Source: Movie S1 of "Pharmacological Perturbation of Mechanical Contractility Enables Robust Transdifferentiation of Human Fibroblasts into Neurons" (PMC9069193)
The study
The authors treat cultured primary human foreskin fibroblasts (HFFs) with (−)-blebbistatin (Ble), a selective inhibitor of nonmuscle myosin II that blocks actomyosin contraction, and test what perturbing the cytoskeleton does to cell mechanics and cell identity.

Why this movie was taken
It is the live tracking of HFFs under Ble treatment. According to the methods, the cells are on a coated surface in serum-free medium with the growth factor FGF2 and 20 µM Ble. It is a single panel of greyscale transmitted-light images with black borders at the sides; no fluorescent marker is described, and no untreated control is shown. A clock in red at top right starts at 00:00:00.000 and appears to read hours, minutes and seconds, but its last value is not clearly legible. The file has 201 frames; the frame interval is not stated. Whether Ble was added exactly at time zero is also not stated. The scale bar at bottom left is labelled 50 µm.

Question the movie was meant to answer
Does the shape of the fibroblasts change during Ble treatment, and if so, how and when?

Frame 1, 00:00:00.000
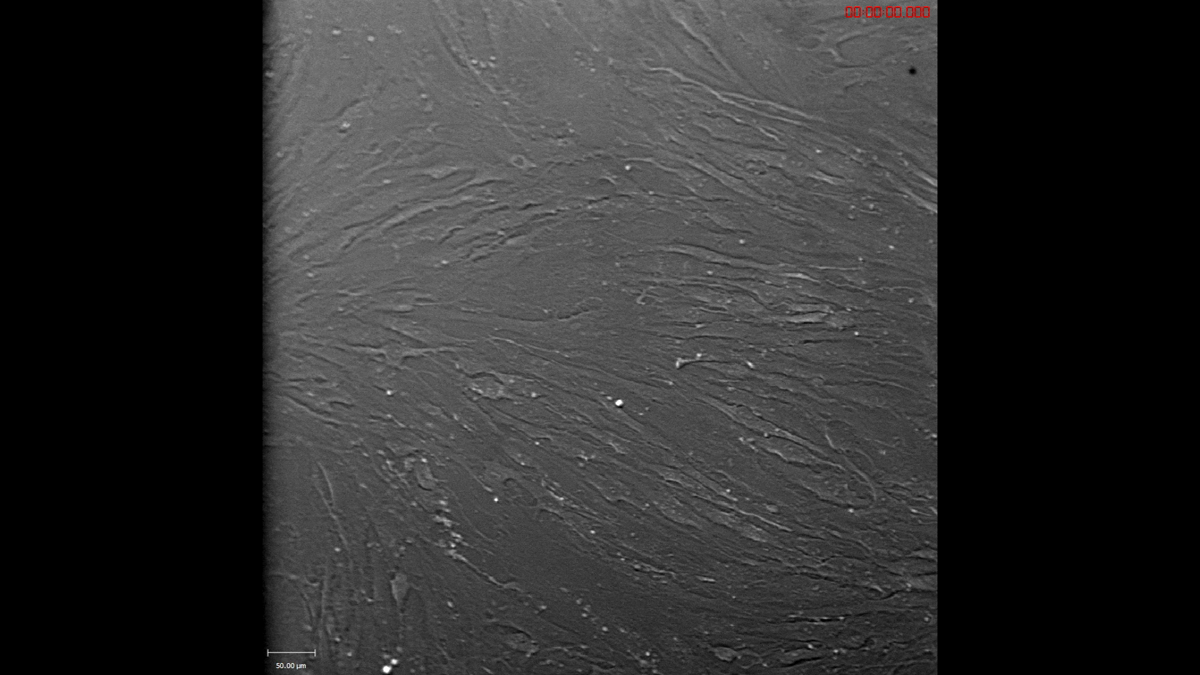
These primary human fibroblasts hold their shape by balancing contraction against adhesion. Nonmuscle myosin II filaments pull on actin stress fibres, integrin-based focal adhesions anchor that pull to the coated surface, and microtubules and intermediate filaments help bear the load. In fibroblasts generally, this tension spreads the cell body flat, retracts the rear and restrains protrusions. Blebbistatin holds myosin II in an ADP-phosphate state that binds actin weakly, so force drops while actin can still polymerise. The experiment therefore asks what shape these cells take when contraction is removed but adhesion and protrusion are not.

At clock zero the fibroblasts look like a typical, mechanically intact sheet. They are long, thin spindles, packed nearly edge to edge and aligned with their neighbours into streams that curve and converge toward the left side of the field, the order that crowded fibroblasts usually reach by contact guidance. Contrast comes only from refraction, and the low relief of most cell bodies says they are well spread; the few small, bright bodies are probably rounded cells or debris. I see no widespread retraction or branching, so the drug has probably had little time to act, although its addition time is unknown. Stress fibres and tension are inferred, since neither is labelled.

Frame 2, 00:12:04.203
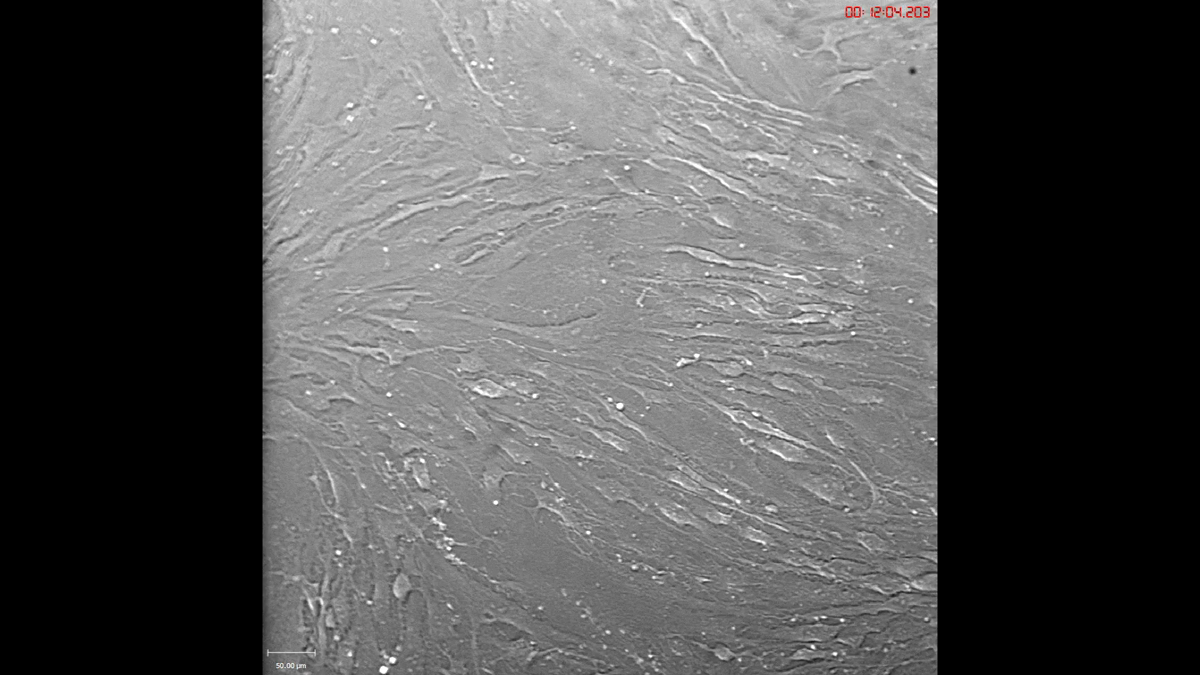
The fibroblasts are starting to lose their flat, tightly spread form, while their ends and overall alignment largely stay in place. Within about 12 minutes, some cell bodies in the lower centre and right-hand streams have become lens-shaped swellings with sharper edges, joined to narrower processes, where the sheet was low in relief before. They are still a minority: the number of clearly compact bodies has hardly risen. The whole image also brightened, and a focus shift could add contrast, but the uneven change from cell to cell suggests real thickening.

This speed fits a mechanical response rather than new gene expression. In other fibroblasts, blebbistatin takes apart stress fibres and mature focal adhesions (PMC3396643). Here, falling tension in those fibres, including ones that press down on the nucleus, probably lets the cell centre rise and the thin flanks narrow. The preserved streams suggest that adhesions and neighbour contacts still hold most cells. I see no widespread detachment or extensive branching yet, and without an untreated control, the link to the drug remains an inference.

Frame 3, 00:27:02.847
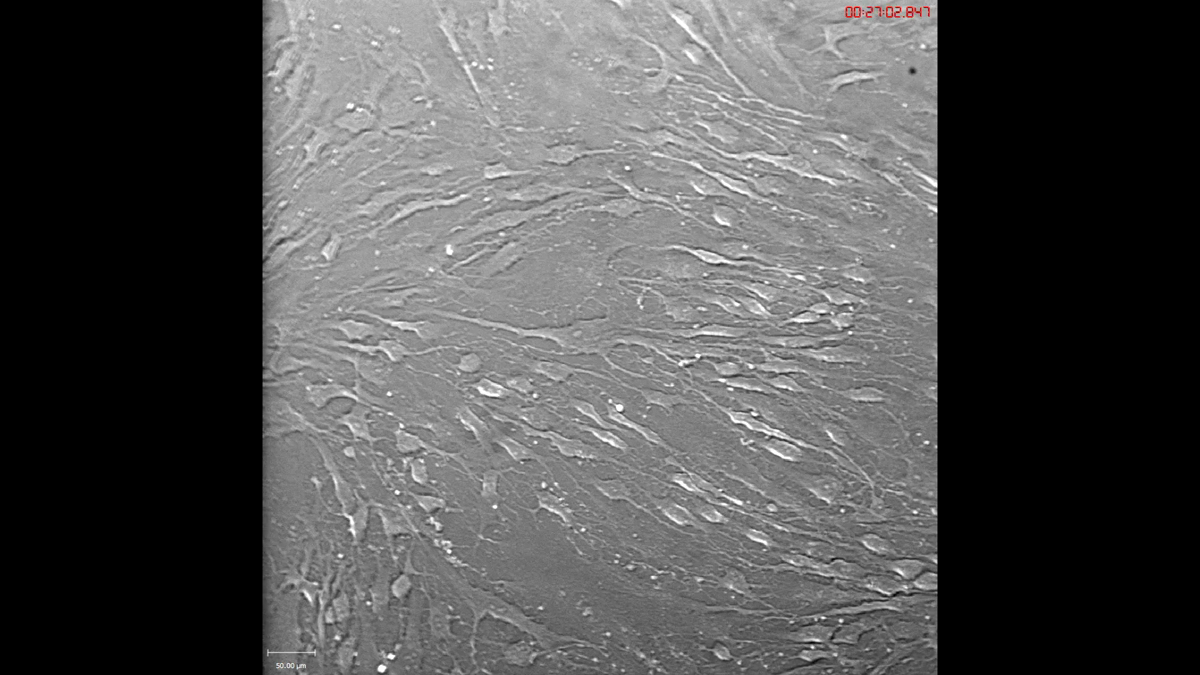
The fibroblasts are now separating into compact bodies and thin, often branched processes, so the change has gone from swelling to a real loss of spread area. In the central and lower-left streams, cells that were barely outlined at 12 minutes have become discrete spindles or angular bodies, with fine strands crossing the smooth gaps between them. Overall brightness is similar in both frames, which strengthens the case for real thickening.

Most bodies stay near their earlier positions and the streams persist, so the cells are reshaping in place rather than migrating or detaching. Without stress fibres bracing them, thin flanks probably collapse inward under membrane tension and elastic recoil, while surviving adhesions hold the tips. Microtubules and intermediate filaments probably support the strands, and tail retraction, which normally needs myosin II, would fail. Many strands are therefore probably remnants of the spread cell, although actin-driven outgrowth could add branches; these two frames cannot separate the two.

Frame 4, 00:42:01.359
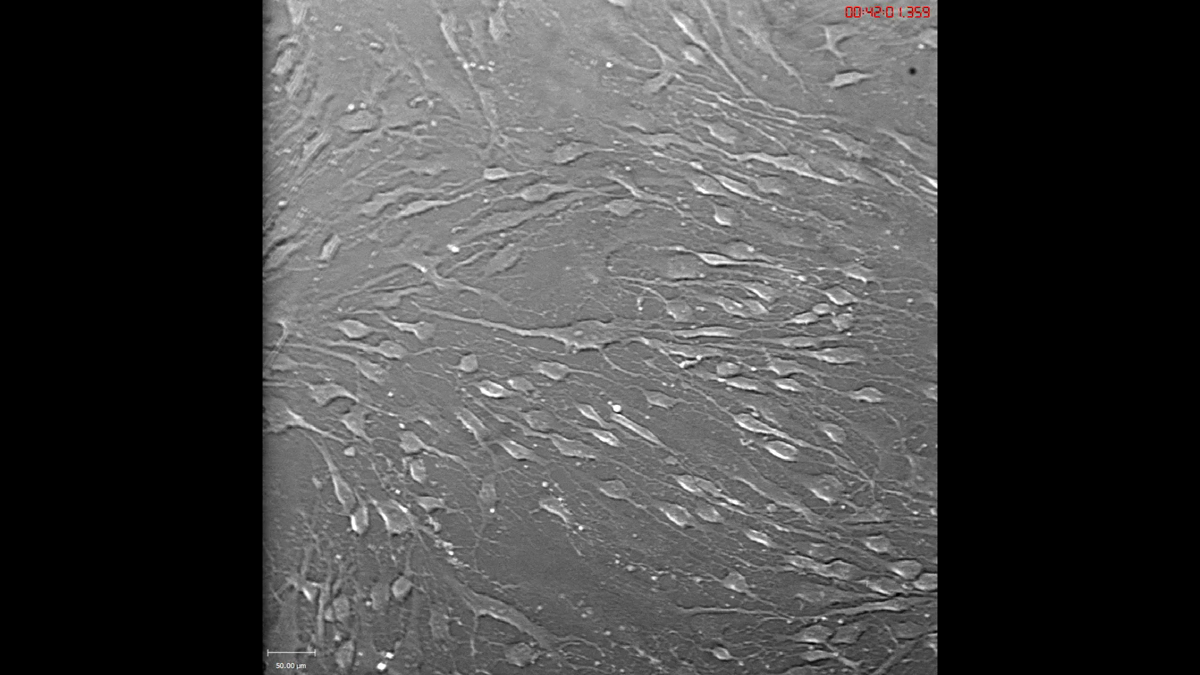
The fibroblasts keep gathering cytoplasm into compact central bodies, and the change is spreading to cells that lagged behind. In the upper-right stream, long, thick spindles have shortened into lens-shaped bodies with thin tails, and flat neighbours now have clear outlines. An isolated cell above them has drawn in much of its tapered end, so some processes do shorten even with myosin II presumably inhibited. Elastic recoil or residual contraction could do this.

Most bodies hold their positions and many strands remain, so adhesion at the tips probably still outlasts the loss of tension along the flanks. The change looks more gradual than in the previous interval, as expected if much of the stored tension has already been released and slower cytoskeletal rearrangement follows. The response is also uneven: a large central cell stays broad and elongated, perhaps because cells differ in initial tension, adhesion or support from neighbours. Many strands look inherited from the earlier spread shape, but I cannot exclude new outgrowth.

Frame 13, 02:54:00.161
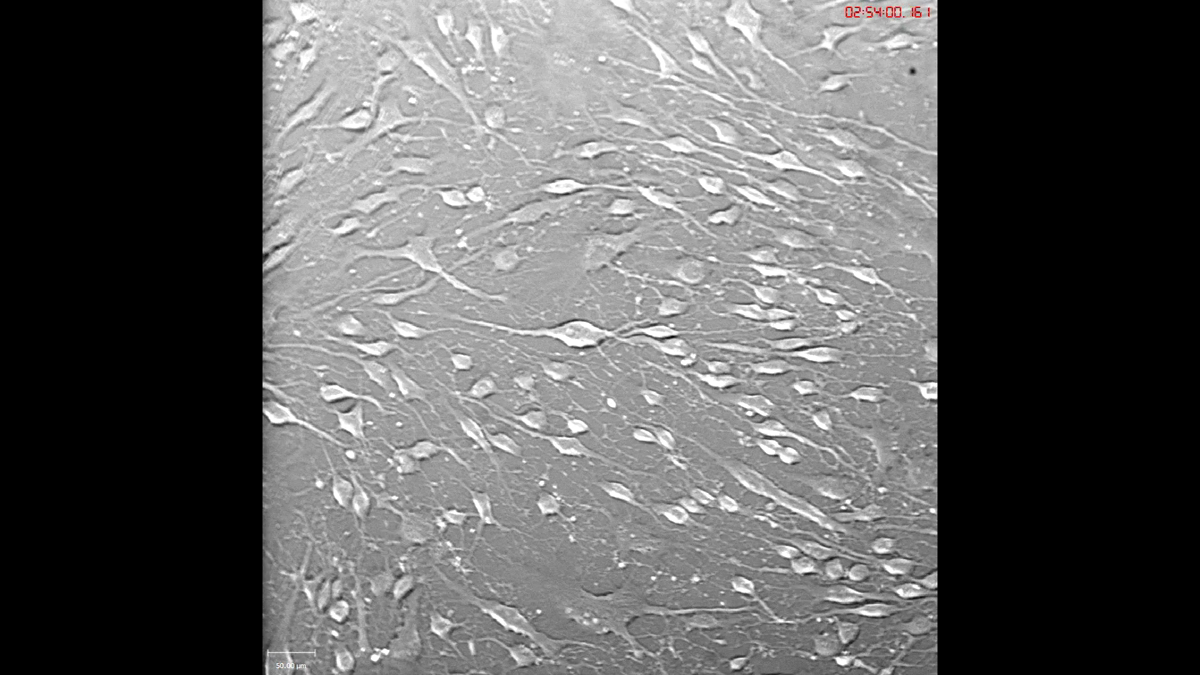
The fibroblasts have largely settled into a low-tension shape of compact body plus thin processes, and at least two of them begin to divide. Compaction went on well past 42 minutes: the number of compact bodies rose by more than half again by about 01:39 and then levelled off. The large central cell that was still broad had by then drawn into a lens with narrow tails, so its resistance was only a delay. A long cell in the lower-right stream stays extended, so compaction is not universal. The plateau fits adhesions and the remaining cytoskeleton balancing a small residual tension.

In that stream, one swollen body becomes two-lobed at 02:24 and two round bodies by 02:39; a nearby cell pinches about 15 minutes later. In the upper-right stream a third cell rounds up and is notched at 02:39, but its notch has not deepened by 02:54. This looks like cytokinesis, which is striking because myosin II normally drives the furrow. Inhibition may be partial: in other human fibroblasts, 12.5 µM blebbistatin left some cells binucleate while others completed cytokinesis (PMC554097). I cannot confirm chromosome separation or abscission.

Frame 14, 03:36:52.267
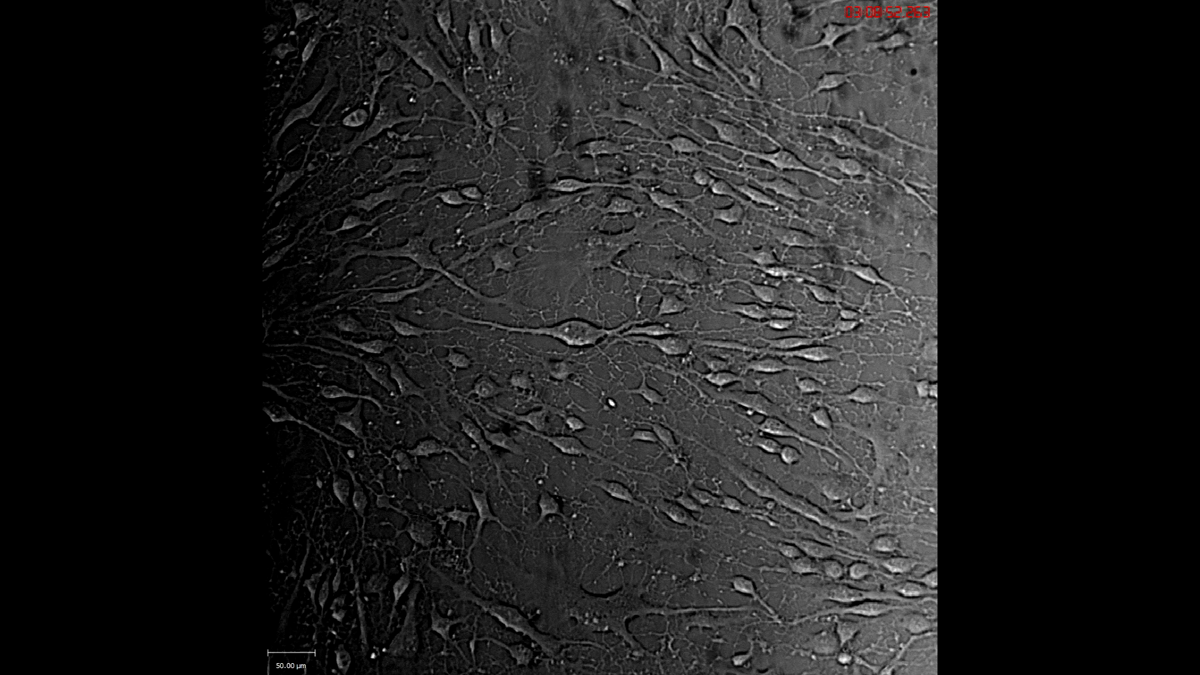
The fibroblasts are mostly holding their low-tension shape; the frame's own clock reads 03:08:52, so only 15 minutes have passed. Bodies, main processes and streams stay almost in place, so the remaining cytoskeleton and adhesions probably balance what little tension is left. A fine, branching mesh now shows between the cells, but illumination and focus changed abruptly, so I cannot call it new growth. It probably includes retraction fibres and thin branches left as flanks withdrew, and the gaps I called smooth at 27 minutes may already have held such strands out of focus.

Division has mixed success. The notched cell in the upper-right stream is one unnotched body again, so its furrow probably regressed, as expected if too little myosin II works to drive it inward. Just above it, two adjacent bodies lie where one lens-shaped body stood. An upper-left cell has become a smoother oval with a dark band across it, probably a chromosome plate. The earlier pair in the lower-right stream remains two round bodies, which fits division but does not prove complete separation.

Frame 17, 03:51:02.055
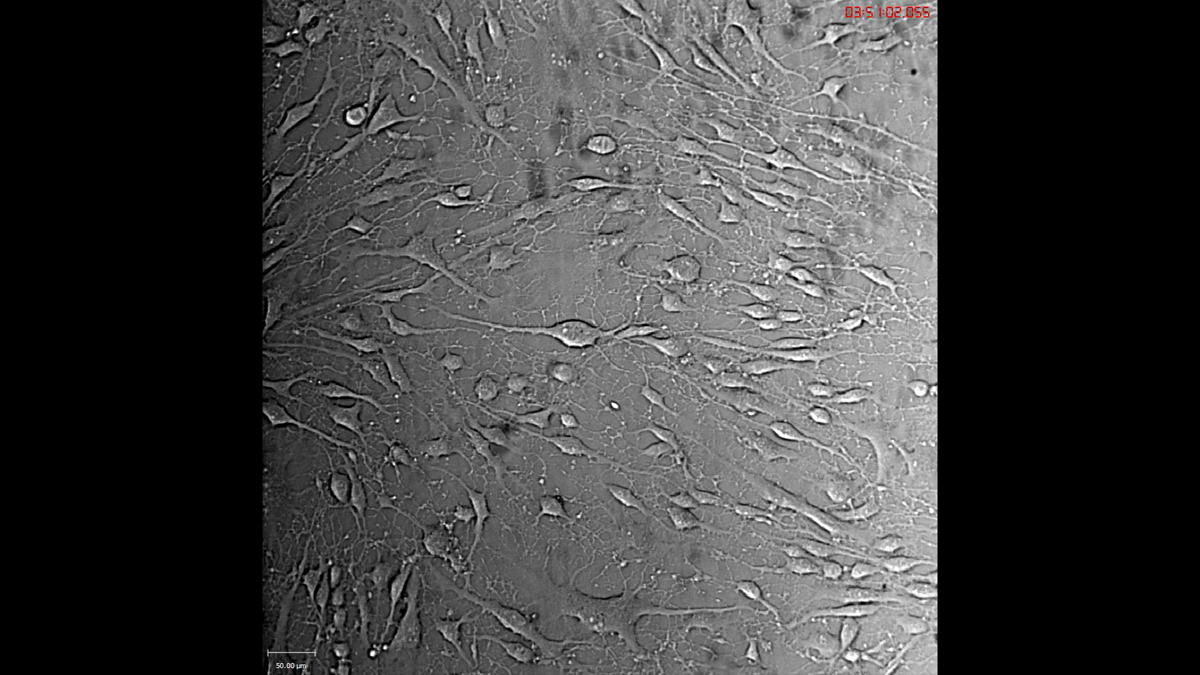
The fibroblasts hold their overall low-tension pattern over these 42 minutes (03:08:52 to 03:51:02), but single cells stay active, and one attempted division fails. In the lower-right stream, the two halves of the cell that had pinched at 02:54 flatten together into a single thin, ragged-edged shape, so the furrow probably regressed before the halves separated. Weak myosin II would leave little force to hold the furrow closed, while actin-driven spreading could pull the halves flat; a binucleate cell is the likely product, though nuclei are not labelled.

In the central right stream, two bodies slide toward each other along the strands, each moving roughly 10 µm, until their tapered ends touch. Cytoplasm and nucleus can therefore travel along existing processes; microtubule motors such as dynein could drive this, since myosin II is presumably weak.

Two cells look mitotic. The upper-left cell keeps its band to 03:36 and is a ball by 03:51, and near the upper centre a lens-shaped cell becomes a refractile oval with cross-bands. Swelling pressure could support such rounding despite low cortical contraction.

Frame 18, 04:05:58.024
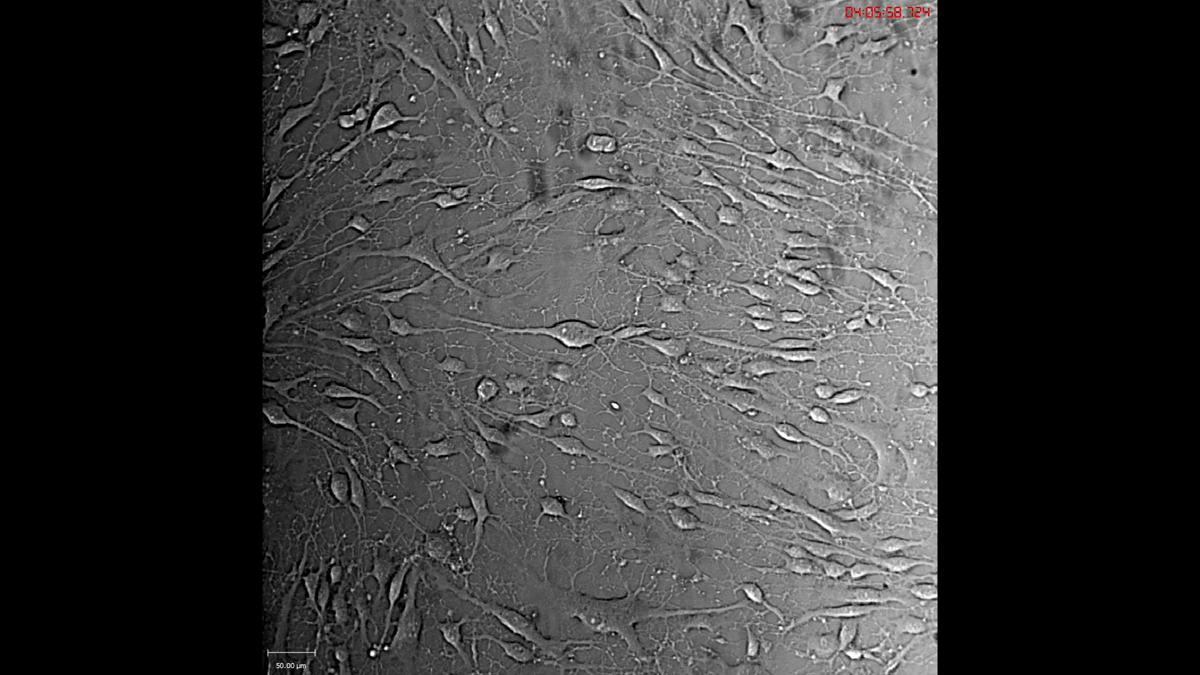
Three fibroblasts are now cleaving while the population holds its low-tension form. The banded oval near the upper centre has become two equal, closely pressed lobes with a cleft between them, which strongly favours mitosis over simple rounding. The upper-left ball has also become two joined bodies, so its earlier band was probably a metaphase plate. Right of centre, a large rounded cell loses its single sharp outline and becomes two low lobes with clefts on either side. If myosin II is inhibited, residual activity, or spindle-driven elongation and daughters pulling on the substrate, could help form these furrows; complete separation is not shown.

More cells appear to be entering mitosis: left of centre a round cell becomes a compact, refractile ball, and a flat, triangular neighbour of the upper-left pair thickens and rounds. In the right-hand stream an angular cell also rounds up slightly. The mesh and streams barely change, so adhesion probably still preserves the overall layout while individual cells remodel.

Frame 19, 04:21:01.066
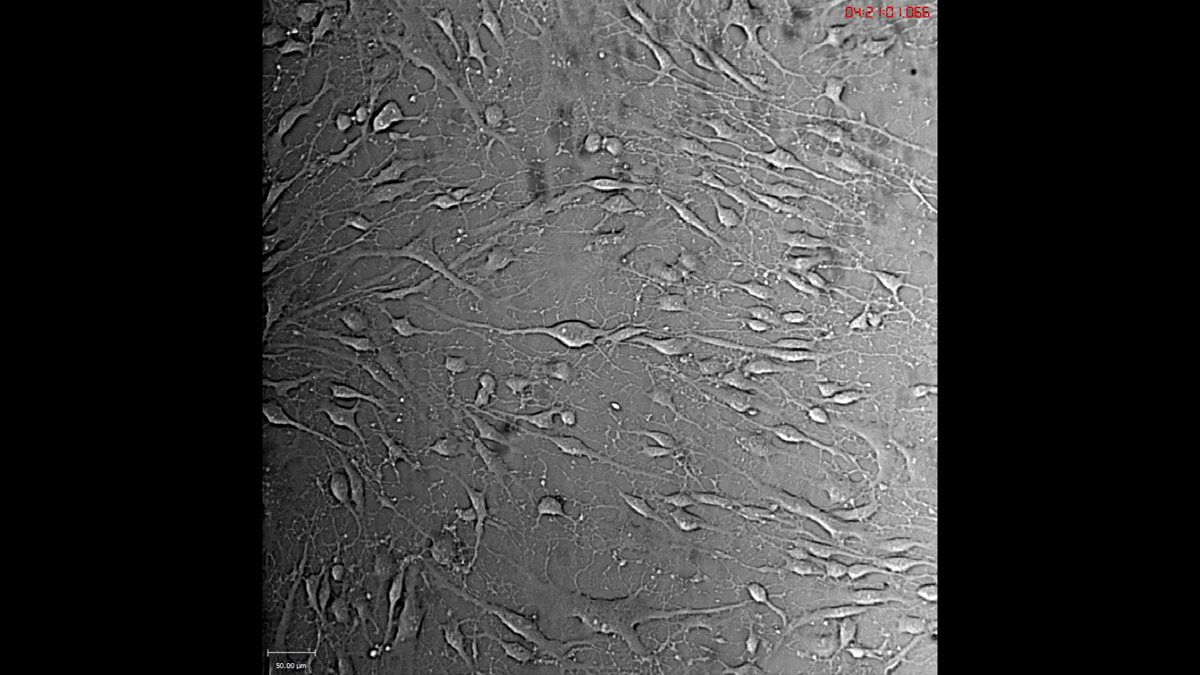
The dividing fibroblasts carry their cleavage forward: in the upper-centre pair, the pressed lobes have become two equal round bodies about 23 µm apart, centre to centre. The upper-left pair is now two similar, clearly parted balls, and the two lobes right of centre have also drawn apart around a small bright link. Left of centre, the compact ball has become a two-lobed body, so its earlier rounding was probably mitotic, though its lobes are uneven. Ingression within 15 minutes suggests that some myosin II remains active, or that spindle elongation and daughters pulling on the substrate can substitute.

Deep furrows need not last. The older pair in the lower-right stream, about 26 µm apart at 03:51, is now about 20 µm apart, and the cleft between its bodies is filling in. A bridge that was never cut would let them draw back together, so abscission is unproven in every pair. Elsewhere a rounded cell in the right-hand stream turns angular and a compact body further up gains pointed corners, probably through actin-driven protrusion. Most other bodies and the mesh barely change.

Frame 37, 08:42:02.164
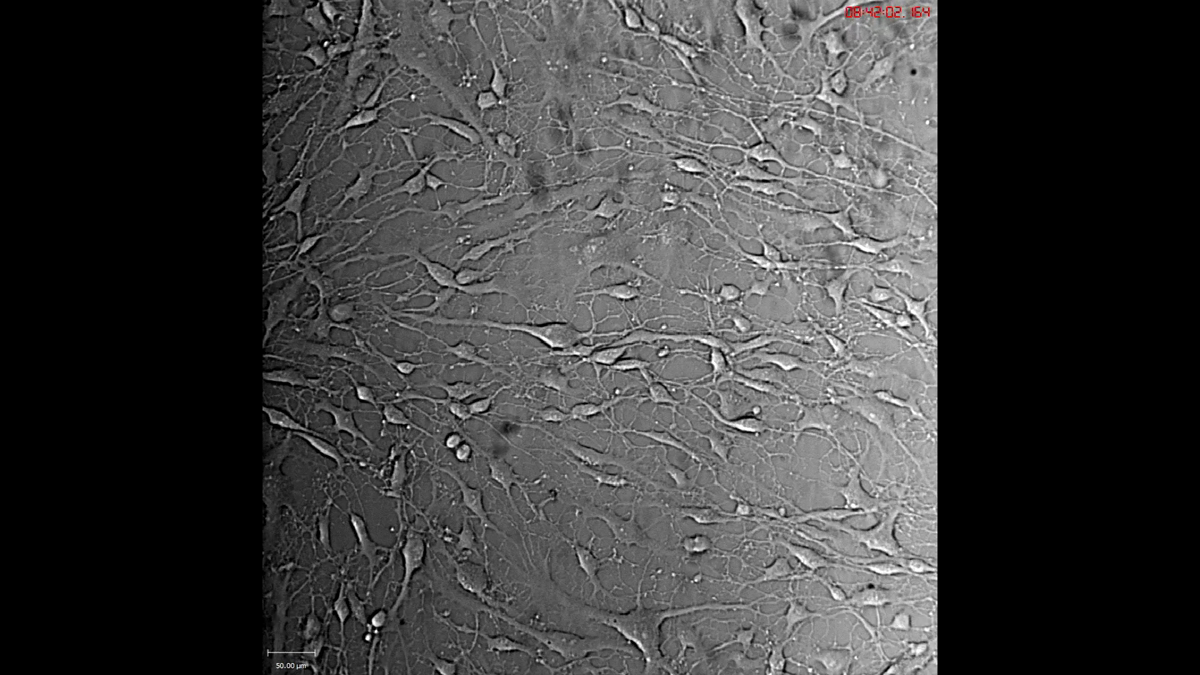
Most fibroblasts that cleaved have become single cells again, while the population moves beyond passive collapse and builds a branched network. The pairs at upper centre, left of centre and right of centre each rejoin into one body between about 05:18 and 05:48; the lower-right pair does so by about 05:18 and the upper-left pair by 06:17. A cell below the upper-centre pair furrows at 04:48 and is one flat body by 05:33. Furrows therefore form but regress, as expected when weak myosin II cannot stabilise them until abscission, so many of these cells are probably binucleate. Blebbistatin produces binucleate cells in other human fibroblasts (PMC554097).

In the right-hand stream many simple spindles have given way to angular bodies with several processes, and thicker strands join cells and enclose smooth gaps. Many strands are probably new, built by actin-driven protrusion, while weak myosin II leaves branches unretracted.

Cleavage continues: left of centre a ball at 08:27 is two round bodies at 08:42, and a cell in the lower-right stream looks two-lobed. One pair right of centre, formed at about 08:00, has moved about 30 µm apart, so separation sometimes succeeds. Neuron-like outline alone says nothing about identity.

